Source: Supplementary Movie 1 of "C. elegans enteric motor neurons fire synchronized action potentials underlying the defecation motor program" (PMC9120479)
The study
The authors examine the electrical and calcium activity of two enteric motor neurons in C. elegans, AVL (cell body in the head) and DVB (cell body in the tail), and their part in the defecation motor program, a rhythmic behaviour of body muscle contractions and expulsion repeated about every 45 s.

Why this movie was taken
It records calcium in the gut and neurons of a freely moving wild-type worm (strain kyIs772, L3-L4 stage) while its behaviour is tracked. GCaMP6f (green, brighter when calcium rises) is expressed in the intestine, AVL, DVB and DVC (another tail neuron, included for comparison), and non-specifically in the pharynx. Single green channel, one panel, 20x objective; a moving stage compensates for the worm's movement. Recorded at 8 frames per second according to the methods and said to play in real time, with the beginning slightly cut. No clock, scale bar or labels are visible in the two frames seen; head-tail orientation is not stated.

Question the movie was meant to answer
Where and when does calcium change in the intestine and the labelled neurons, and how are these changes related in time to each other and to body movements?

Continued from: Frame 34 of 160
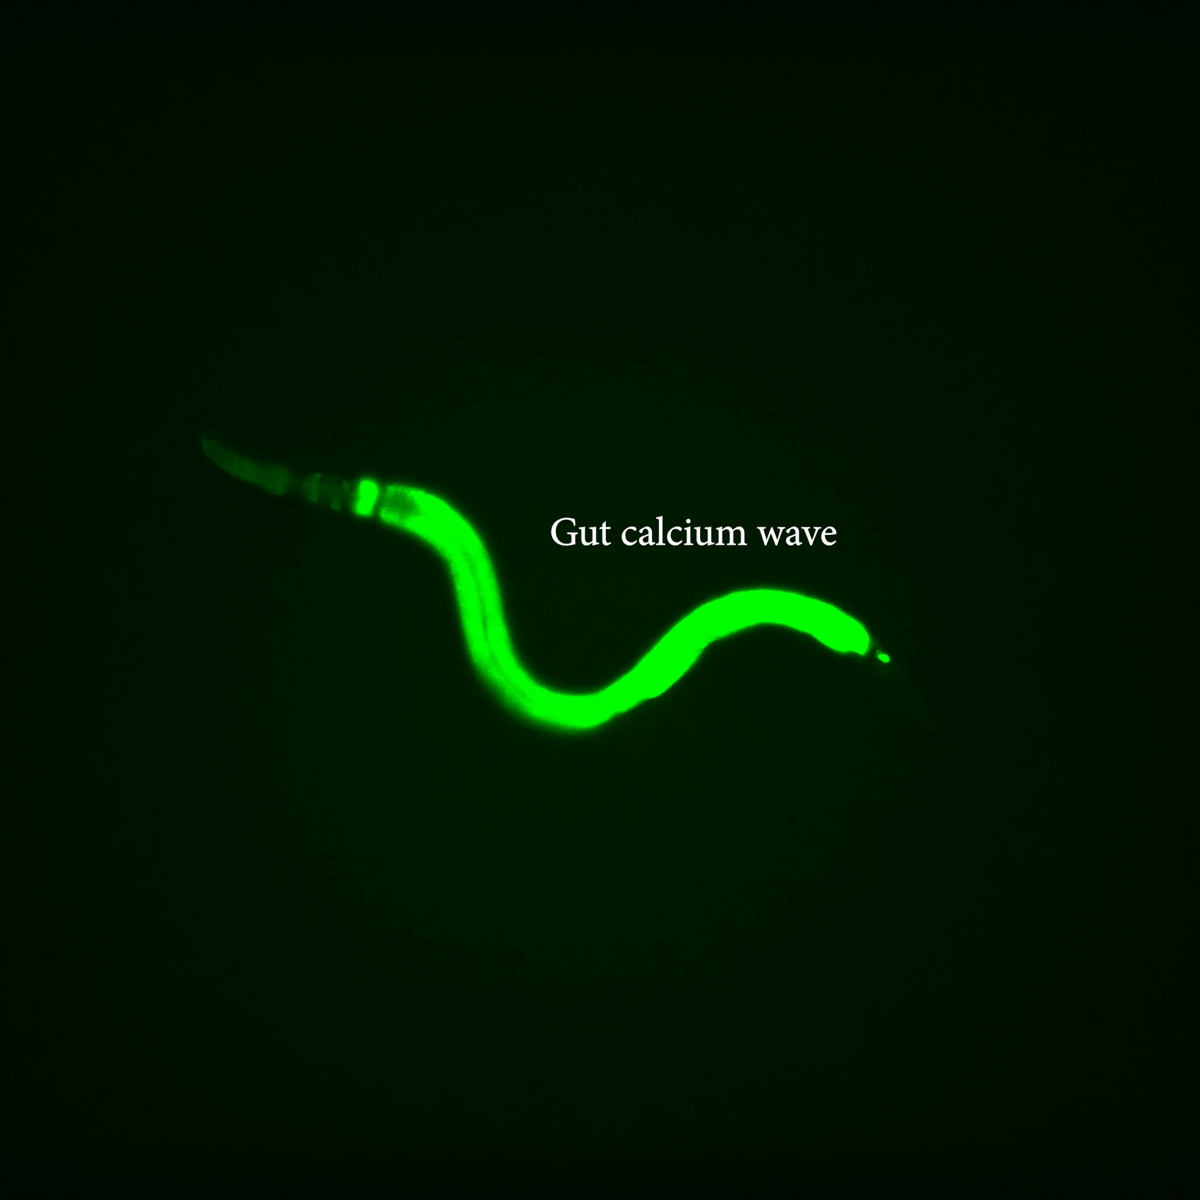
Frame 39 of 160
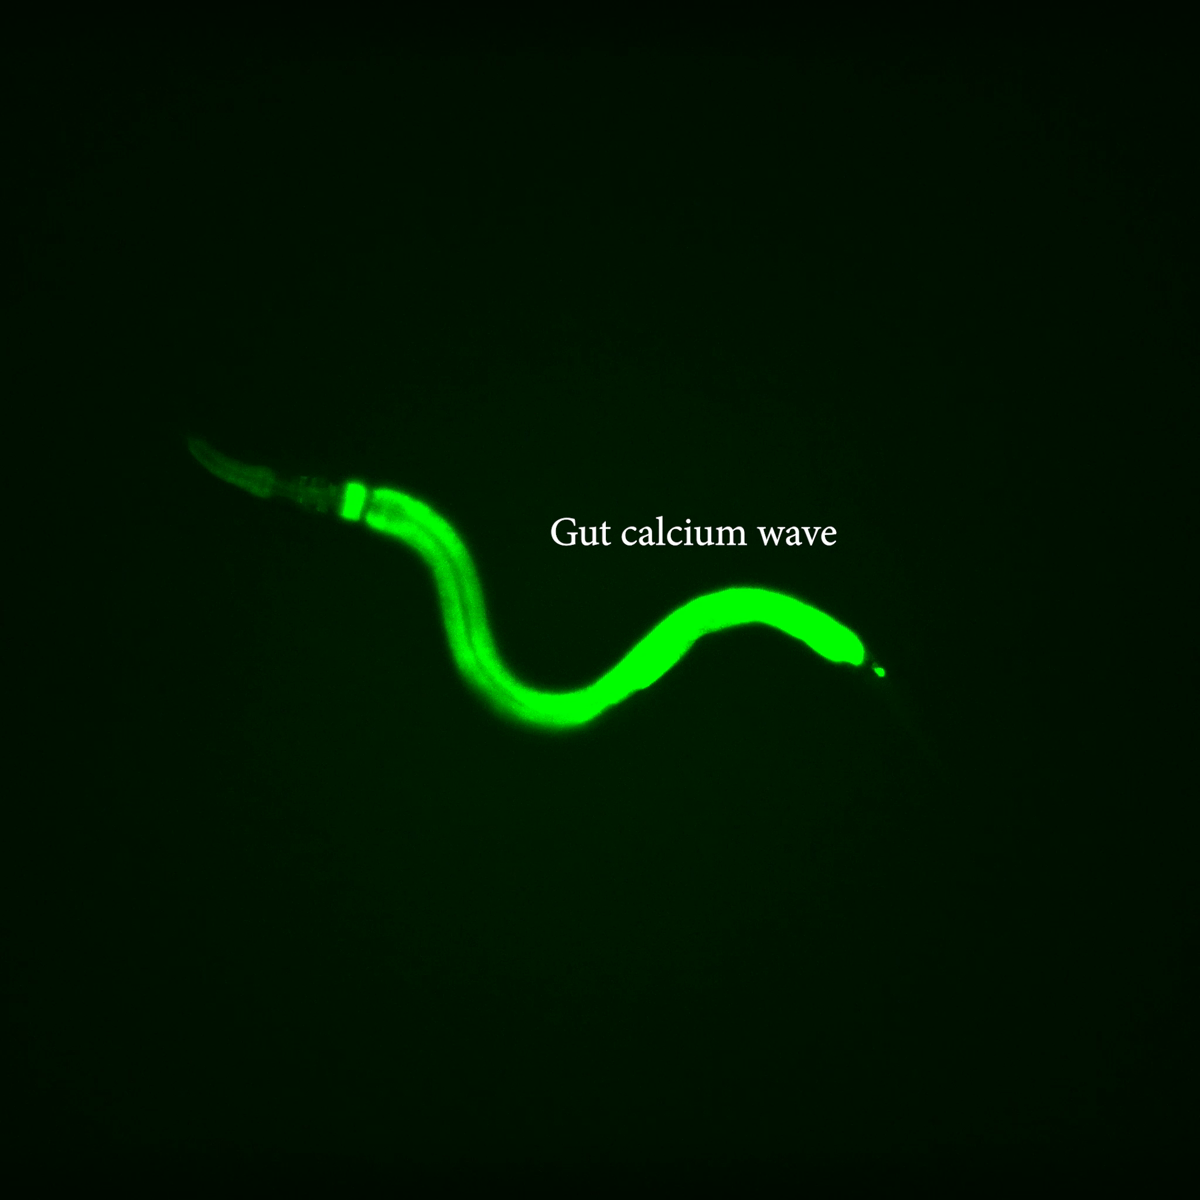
The anterior half of the gut is leaving its calcium plateau while the short segment behind the bright ring is finally joining in. Over about 0.5 s, GCaMP in the cells flanking the lumen between that segment and the midbody bend fades gradually and the dark lumen shows more clearly, probably as SERCA and other pumps outpace IP3-receptor release. The dim segment meanwhile brightens, mostly along its edges. These opposite changes in neighbours argue against a uniform change in focus, so this segment was delayed rather than excluded, as my earlier notes implied. The posterior gut stays saturated, which could hide a decline there, so I cannot say that the anterior recovers first.

The posterior contraction relaxes: the ring-to-tail length regains more than half of what it lost, and the tail spot begins to draw away from the gut end. The bends continue to move headward relative to the body, so the reversal goes on as the muscles relax. The tail spot shows no calcium rise and the faint AVL point stays dim, so no neuronal response is evident as gut recovery begins.

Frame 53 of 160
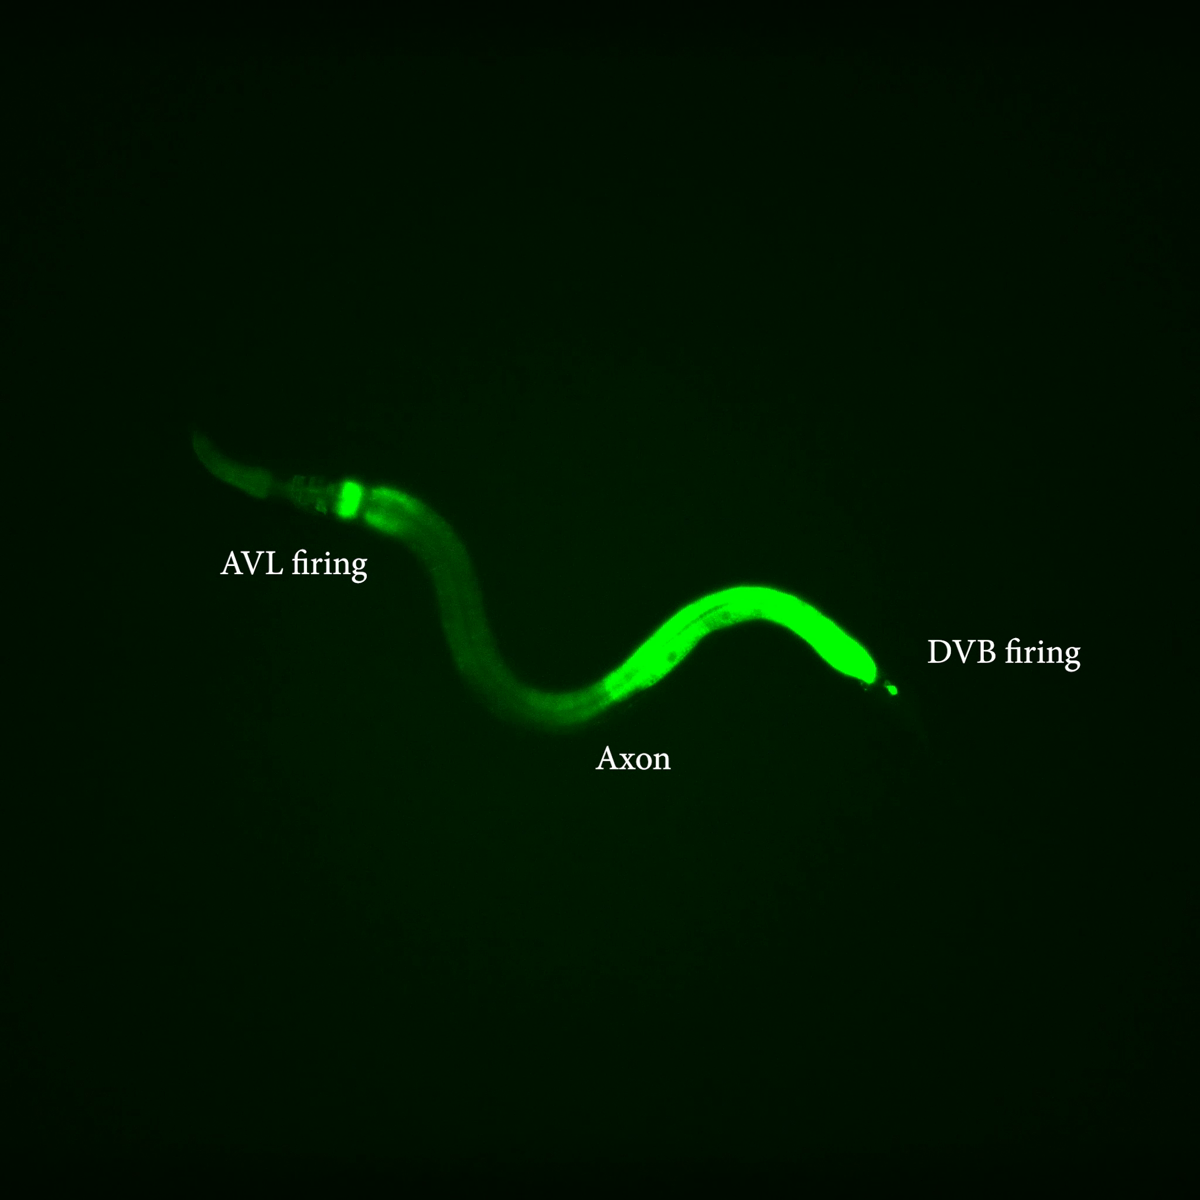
The gut is recovering from its calcium wave, and the enteric neurons have just begun to fire. Over about 1.4 s, GCaMP falls nearly to resting in the anterior limb, then through the midbody bend. The posterior cells then dip just enough for the lumen and dark inclusions to show. Pumps probably clear calcium in this head-to-tail order, though saturation and uneven expression could distort the timing. A sharp step behind the midbody bend probably marks the border between two gut rings. The late-recruited anterior segment also fades, but lags its neighbour.

In the last step the faint point at the ventral edge of the terminal bulb, AVL's expected place, starts to brighten, and a thin beaded line appears along the ventral side of the midbody, where the authors label the axon. Small points also appear beside the gut end, perhaps neuronal processes reaching the tail. AVL and its axon therefore switch on together, about 3 s after the gut saturated, a delay that fits NLP-40 released by the gut; in other work DVB also fires about 3 s after posterior contraction [PMC3784516]. The authors mark DVB as firing too, but I see no clear rise in the tail soma yet.

The posterior contraction has fully relaxed. The bends drift headward only slowly, so the reversal has largely stopped.

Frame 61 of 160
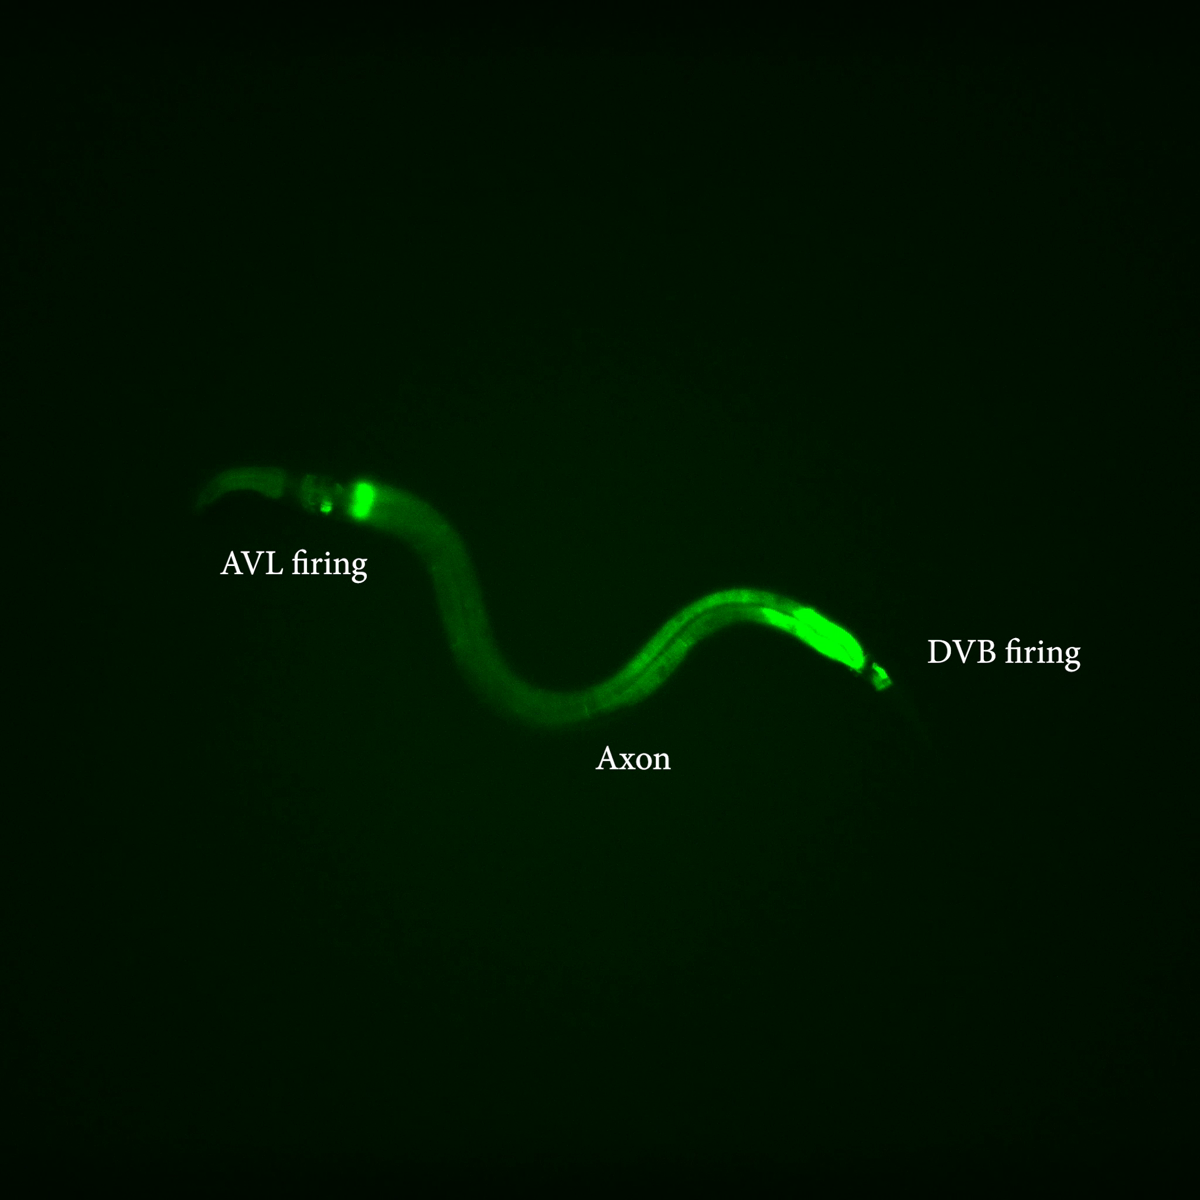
AVL and DVB fire almost together, and the body answers with the anterior contraction and probably with expulsion. AVL's soma climbs from its faint resting signal to saturation within about 0.3 s, as expected if NLP-40 from the gut has activated it. Its axon stays visible as a thin ventral line for about 0.5 s, then fades. At the tail, a dim spot just ahead of the constantly bright one brightens about 0.1-0.2 s after AVL starts and is probably DVB; the constant spot, with no detectable change, may be DVC. This small lag is close to one acquired image, so the firing is near-synchronous; in other work AVL also fires together with DVB [PMC3784516].

From about 0.3 s after AVL's onset, the ring-to-tail length shortens by about 5%, mostly within 0.3 s, with the head swinging. This fits anterior body contraction. At the end of that shortening, about 0.7 s after the neurons start, a fan-shaped sheet lights up between the tail neurons and the ventral side, near the anus. Its shape and timing fit an enteric muscle activated by GABA for expulsion, although GCaMP is not reported there and I cannot see gut contents leave.

Gut recovery continues toward the tail. The late-recruited anterior segment reaches near rest, and only the most posterior cells remain saturated.

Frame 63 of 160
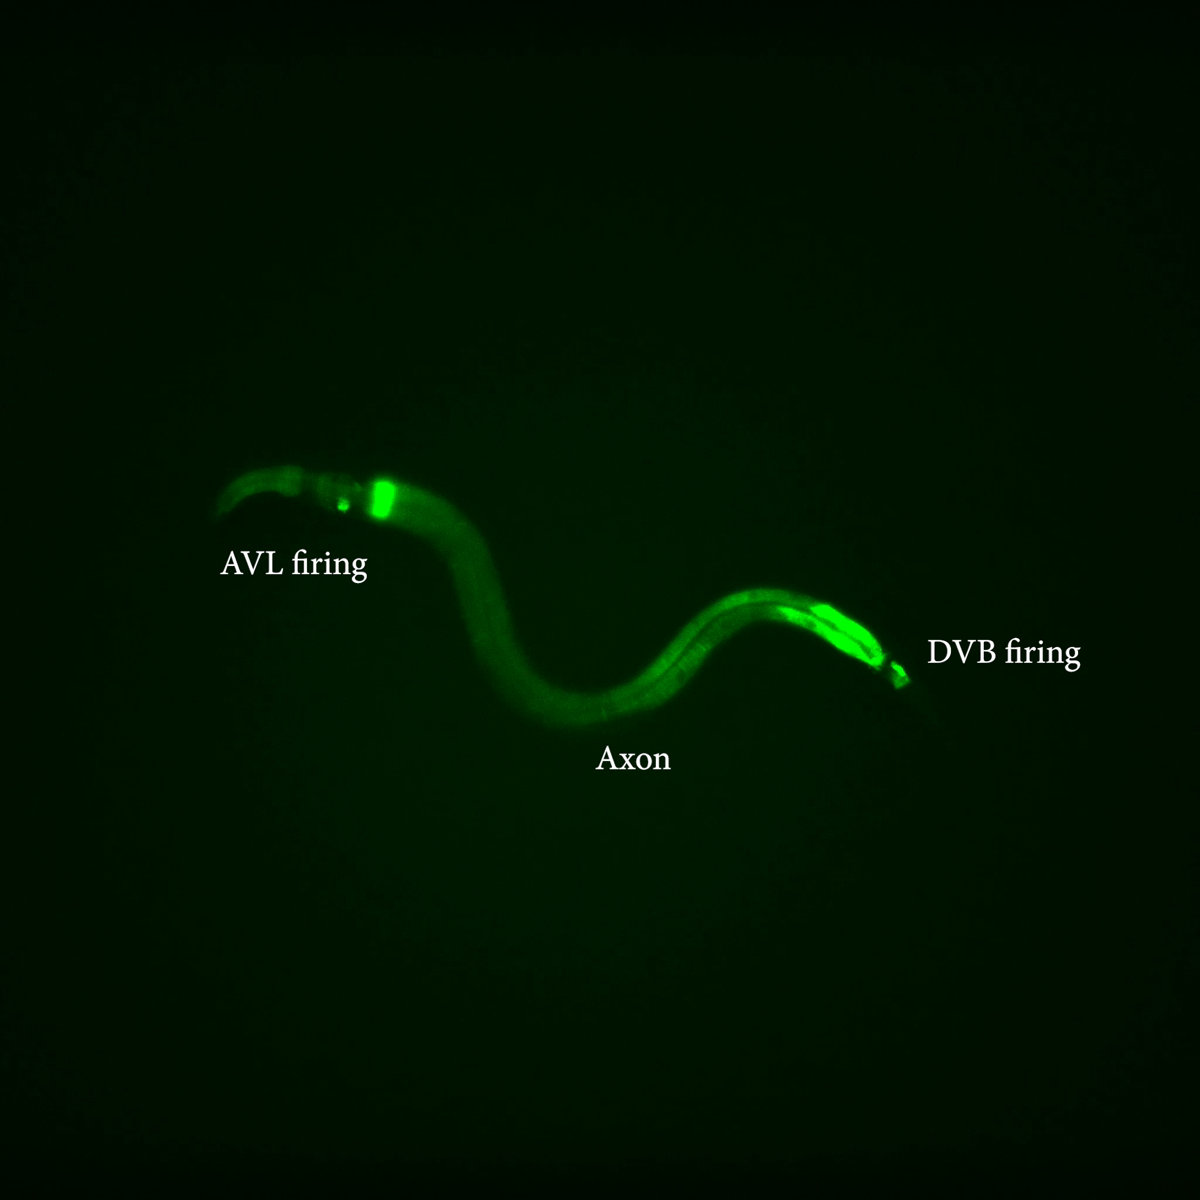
The most posterior gut cells, the last to stay saturated, now begin to leave their plateau. The dark lumen opens as a continuous line almost to the gut end in the last step of about 0.125 s, and the cells just ahead look patchier. This extends the head-to-tail decline, as pumps probably outpace store release there too. A small change in focus or body roll could also sharpen the lumen, so the timing is provisional.

AVL's soma stays bright, dimming only a little, so the neuronal calcium rise is sustained with no new onset. The fan near the anus has already begun to fade, as expected of a brief enteric muscle contraction passing its peak. The AVL axon no longer stands out: the thin line now near its label runs across the body, which fits a gut cell border better.

The head, bends and tail shift together with posture preserved, which stage motion or passive displacement could explain. The ring-to-tail length stays about 4% below its relaxed value, so the second body contraction is being held rather than progressing. No gut contents are seen leaving.

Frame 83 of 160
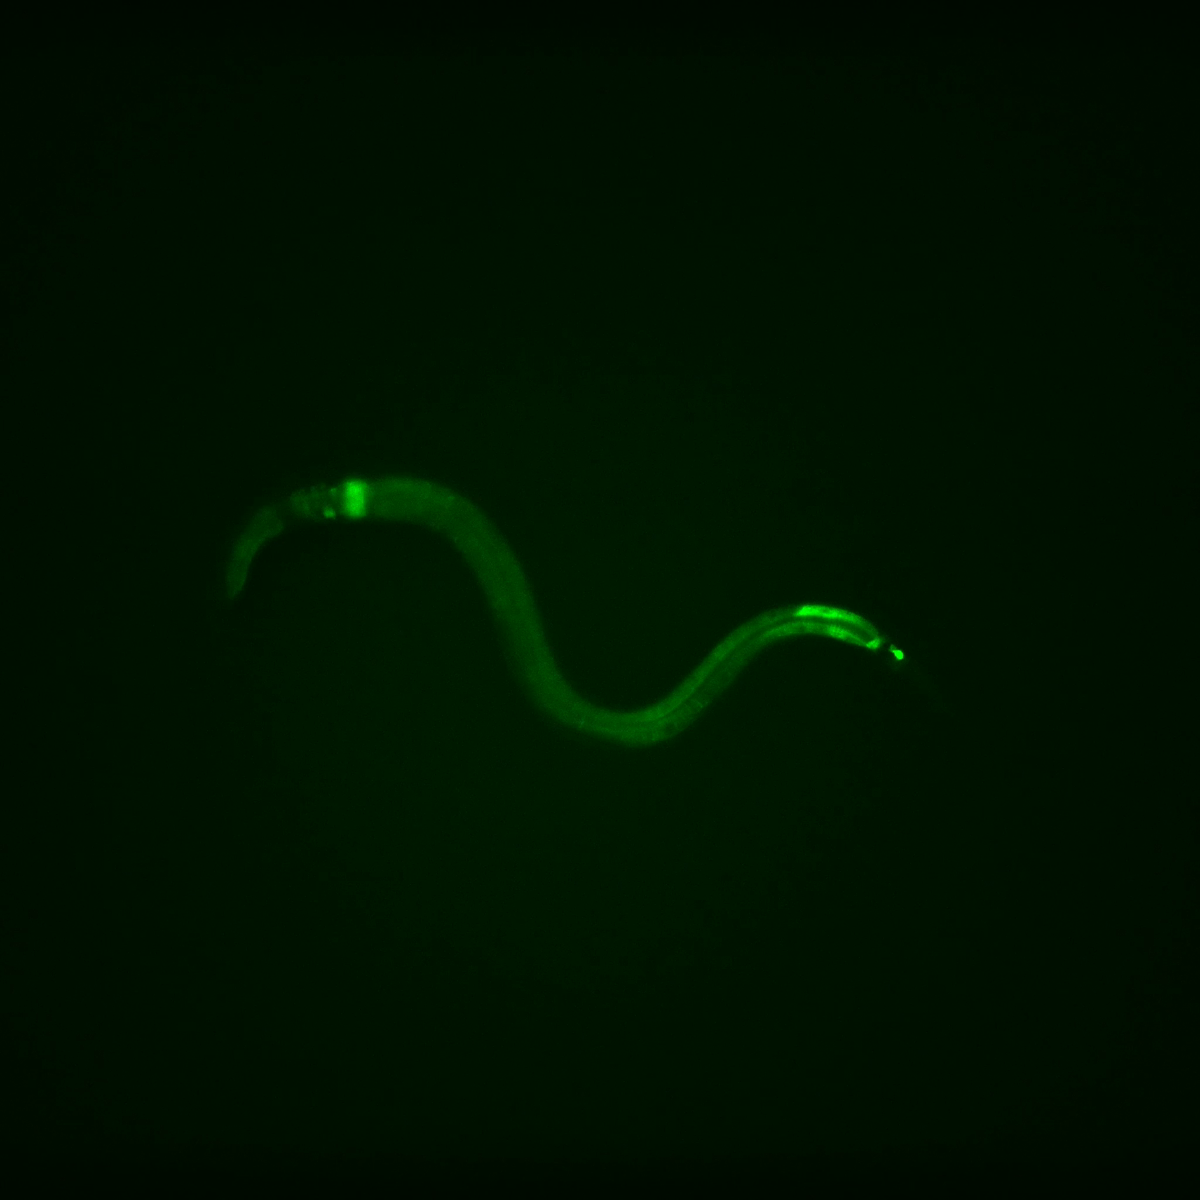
The enteric output ends in two weakening pulses as the body relaxes and resumes forward crawling. The fan near the anus fades, then brightens again twice, each time for about 0.2 s, with peaks about 0.8 s apart, before it disappears. If it is an enteric muscle, the expulsion muscles contracted three times in all, though gut contents are not visible to confirm expulsion. AVL's soma weakens over these 2 s to about half its peak, and the compact tail spots look much as they did before firing, so neuronal calcium is clearing; head bending or focus could add to AVL's fall. The later pulses have no separate rise in AVL comparable to its first.

With the bends nearly still for more than 1 s, the ring-to-tail length recovers most of the second shortening, which fits relaxation of the anterior contraction. In about the last 0.7 s the bends travel tailward along the body, as in forward locomotion. Other work finds forward crawling more likely just after expulsion [PMC4657007].

The posterior gut keeps recovering: its saturated area narrows to patches beside the lumen, uneven between the two sides, so neighbouring cells probably clear calcium at different rates. The ring stays bright until a dimming in the final step, again independent of the main gut wave.

